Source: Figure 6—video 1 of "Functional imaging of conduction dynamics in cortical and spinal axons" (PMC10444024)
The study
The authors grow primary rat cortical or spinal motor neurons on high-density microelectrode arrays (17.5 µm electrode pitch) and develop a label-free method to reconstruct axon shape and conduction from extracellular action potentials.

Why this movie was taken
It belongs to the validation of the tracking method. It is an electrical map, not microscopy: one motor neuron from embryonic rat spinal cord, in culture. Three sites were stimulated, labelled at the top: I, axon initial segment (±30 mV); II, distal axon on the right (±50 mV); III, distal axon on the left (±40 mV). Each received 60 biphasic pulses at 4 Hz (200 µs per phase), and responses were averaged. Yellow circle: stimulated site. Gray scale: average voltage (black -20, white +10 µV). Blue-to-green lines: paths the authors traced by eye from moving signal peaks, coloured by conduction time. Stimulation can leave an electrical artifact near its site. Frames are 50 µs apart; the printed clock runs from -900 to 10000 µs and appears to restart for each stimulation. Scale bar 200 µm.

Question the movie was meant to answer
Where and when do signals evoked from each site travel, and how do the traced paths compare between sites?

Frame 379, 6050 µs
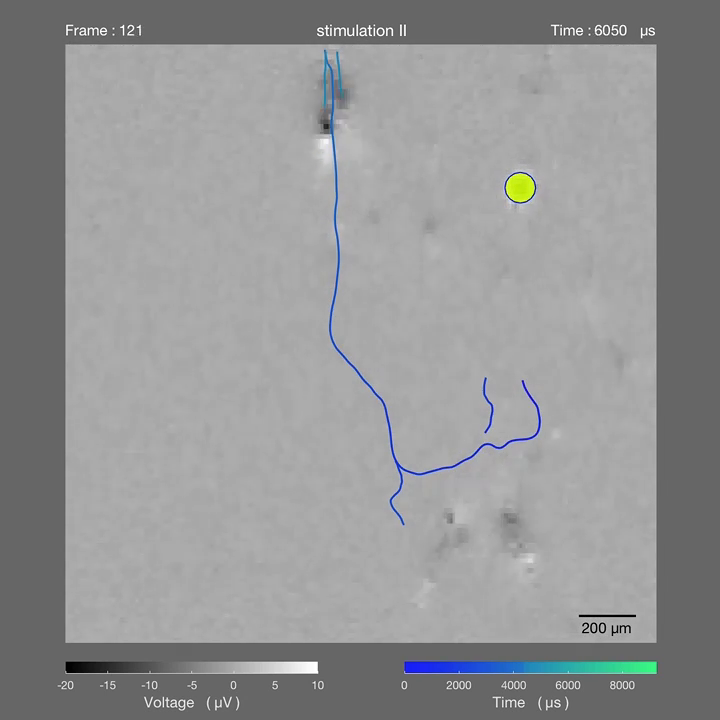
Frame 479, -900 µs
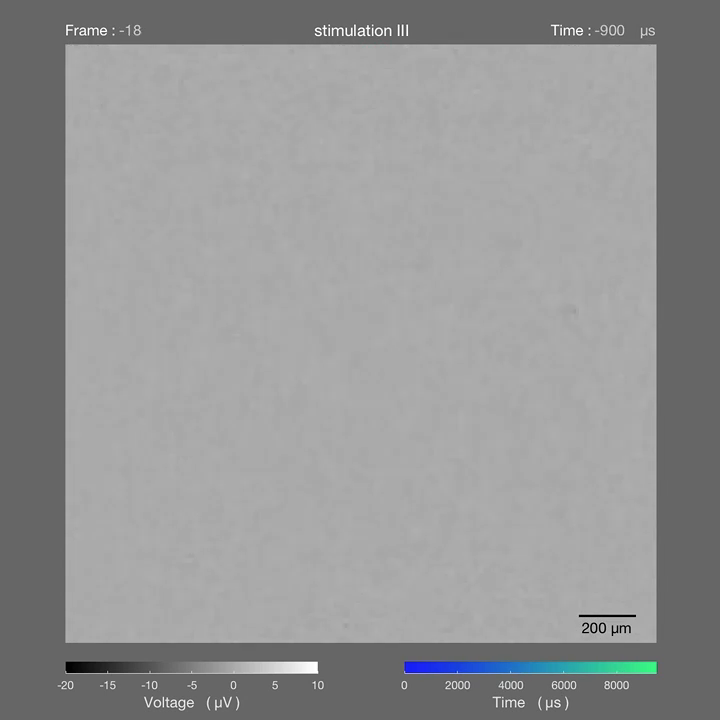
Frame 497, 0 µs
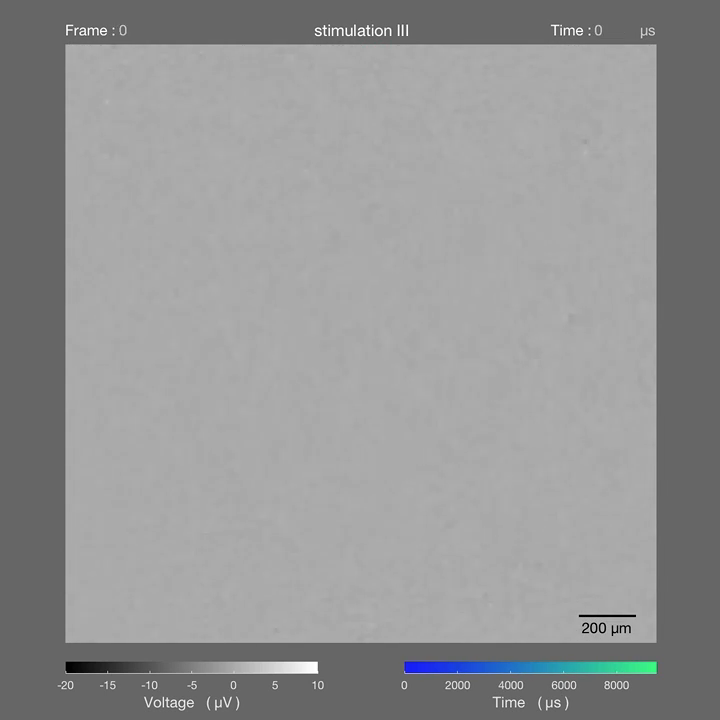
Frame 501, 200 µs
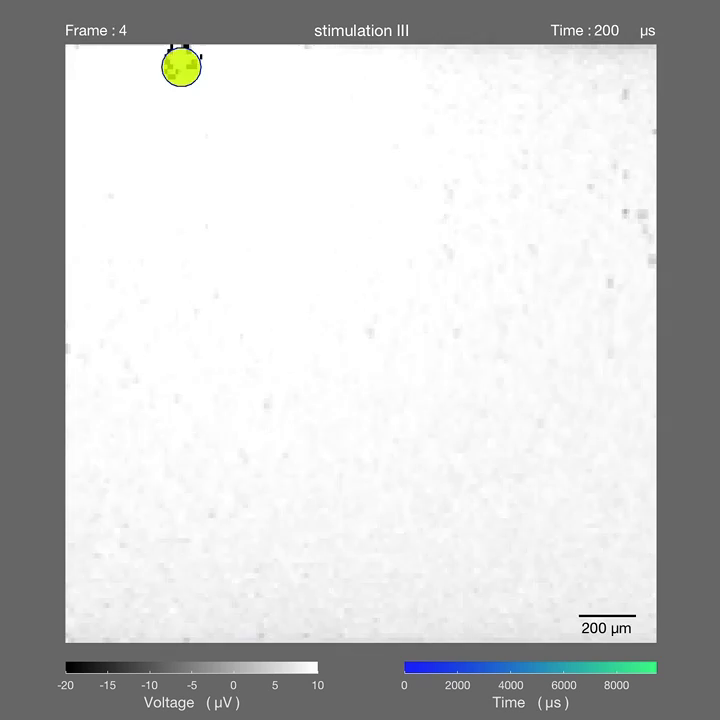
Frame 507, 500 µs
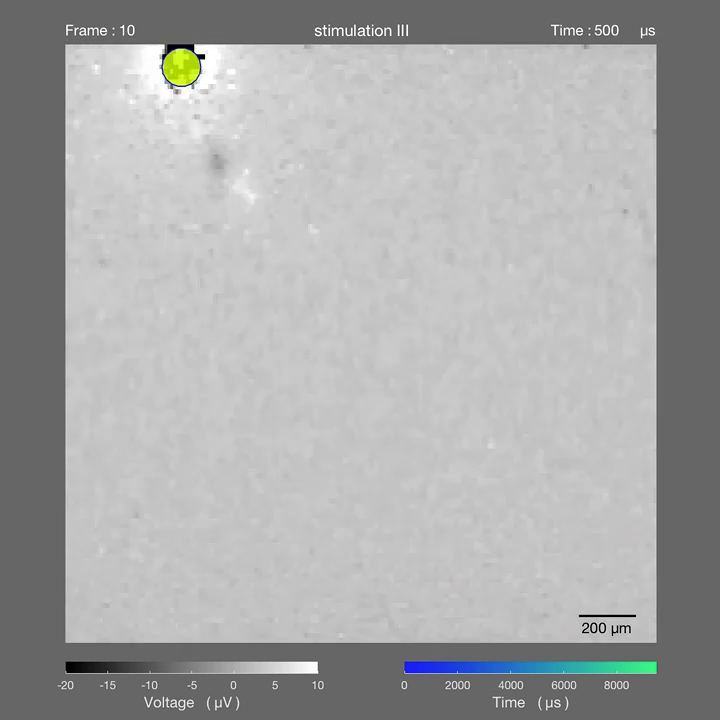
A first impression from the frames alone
Edge-crossing times suggest a junction order: the two sisters share a trunk and the main axon joins through a longer or slower arm. Seen: in II the main-axon spike leaves near 5000 µs and both sisters come in together about 800 µs later. In III the left sister leaves near 3600 µs, a front enters the right sister near 3900-4000 µs and the main axon near 4500 µs. Inference: with additive delays, left-to-right is about 0.3-0.4 ms, while either sister to or from the main axon is about 0.8-0.9 ms. That fits a tree in which the sisters' arms are short (roughly 0.15-0.2 ms each) and the main arm is long (about 0.65 ms). It also predicts the roughly 0.9 ms lateness of the sisters in I. The delay is similar in both directions, so path length or a symmetric load fits better than one-way slow invasion of the soma. Branch-to-branch timing could therefore locate an unseen junction and the spike initiation zone.

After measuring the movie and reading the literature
Spike timing suggests a hidden axon branch point
In one cultured motor neuron, impulses sent back up a branch left the recorded area and returned down the other branches 0.4 to 1 ms later, with delays that mostly fit a branch point outside the map, although the cell's spontaneous impulses fit this only partly.

Two tests this claim needs cannot be run from the movie: an image of the cell beyond the map, and single-trial latencies. A third, the timing of spontaneous spikes, came out partly against it. Everything below concerns one neuron.

A spike travels away from its starting point in both directions and enters every open branch at a junction. If one branch is stimulated far out, the spike climbs to the junction and comes back down the others. The delay between leaving and returning is the sum of two hidden arms.

The first reader saw such delays at the top edge, and they are there in 2 of 2 distal stimulations. In II the main axon's spike leaves at 4.93 ms and both sisters enter at 5.78 ms. In III the left sister leaves at 3.49 ms, the right enters at 3.90 and the main axon at 4.45. The solved arms are about 0.68 ms for the main axon and 0.2 ms for each sister, close to the reader's figures.

Three delays always fit a three-arm star, so the test must come from elsewhere. Main-to-left and left-to-main take 0.85 and 0.95 ms; farther out the two directions differ by 0.12 ms of about 3.3, small but consistent. The sisters keep overlapping relative timing in I and II, as they should if fed through one route. In I the main axon runs about 1.1 ms early and the sisters slightly late, giving a main arm of about 0.62 ms. That is 0.2 ms less than the edge tree gives at site I, and it needs the spike to start before the printed zero.

Spontaneous spikes agree at distant sites to within about 0.15 ms. At the edge all three fronts appear almost together, where the tree predicts a main-axon lag of about 0.45 ms. Overlap, saturation or a start on the main arm could explain this; the movie cannot decide.

A junction beyond the map with a slower main arm therefore remains likely. Why that arm is slow is untested: length or a symmetric load would both do. A shared trunk for the sisters is not shown, since one junction with unequal arms fits as well.

The paper plots these times as trace colours but does not discuss them in the passages read. Its Figure 6A draws the main axon and left sister forking inside the map, where evoked spikes show a 1 ms wait. Figure 6—figure supplement 1 draws a later-coloured neighbour in a motor neuron, by eye only.

Inferring branching from antidromic conduction is established. What is left is a tidy case in one neuron, and a caution about where its initial segment lies.

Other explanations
1. Soma or hillock loading slows the spike. For: junctional delay or block at the AIS-soma transition is classical for motor neurons (PMC4325909). Against: similar delay both ways (0.85, 0.95 ms) and short L→R (0.40 ms), so the load would have to sit on the M arm; the consistent 0.12 ms asymmetry allows a small part. A symmetric load is not excluded. About 0.35, possibly with length.

2. Authors' drawn fork of M and L at site I inside the map (Figure 6A). Against: at y=60, L passes at 3415 µs and M starts at 4487 µs in III; M passes at 4823 µs and L at 5848 µs in II. For: in spontaneous spikes M and L appear there together, which is probably what the drawing follows. Below 0.1 as the electrical junction.

3. Synaptic or second-neuron activation. For: delay near 1 ms; stimulation II visibly excites other processes. Against: near-reciprocal delays, and all branches fire in spontaneous averages. About 0.05.

4. Peak-mixing, drawn lines, M/L overlap or display saturation. Affects spontaneous edge times (0-255 saturation); does not remove the 0.85-0.95 ms evoked gaps. About 0.05 for the main result.

5. Spontaneous start on the M arm rather than at the junction. Would make M early at the edge; distal and edge sites give shifts of roughly 0.1-0.25 ms. Cannot be separated from overlap. About 0.35.

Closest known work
Nearest opened: PMC3609786 (passages), cat neurons in vivo, antidromic latency and collision used to show collaterals. Same: branching inferred from antidromic conduction. Different: no array, no arms solved from reciprocal delays in the passages read.
PMC4980679 (opened, passages): same HD-MEA approach; stimulation spreads both ways along the axon. No junction located from pairwise delays in the passages read.
PMC4325909 (opened, passages): models of antidromic delay or block at the motoneuron AIS-soma transition; source of the loading rival.
PMC7612575 (opened, passages): automated axon reconstruction from array latencies; no reciprocal stimulation in the passages read.
PMC10444024 (source, opened): same data, timing plotted but not used this way in the passages read.
PMC6424875, PMC5633342, PMC4348166, PMC4779934: search results only, not opened.
Left as new: solving hidden arm delays from crossings at a map edge in one neuron, and the conflict with the drawn fork.

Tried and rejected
- Spontaneous edge timing as a clean test: rejected as decisive, because the display is saturated, lines and the soma marker cover pixels, and M and L overlap. The result is still reported because it goes partly against the tree.
- Two-template fit of spontaneous activity from II and III: R² at most 0.62 near the edge, suggestive only.
- Edge rows y=70-110: arms lengthen with distance as expected, but R in III becomes hard to separate from M; y=52-60 used instead.
- Distal L sites for the tree: dropped because evoked conduction there is slower than spontaneous.
- II gap as proof of silence: withdrawn; the control patch was itself active and the gap is somewhat noisier than a late quiet window.
- Stimulation I as an exact measure of the M arm: kept only as approximate, given the 0.2 ms mismatch and uncertain clock zero.
- Eight searches made; none returned a paper that places an unseen junction from array edge-crossing times.

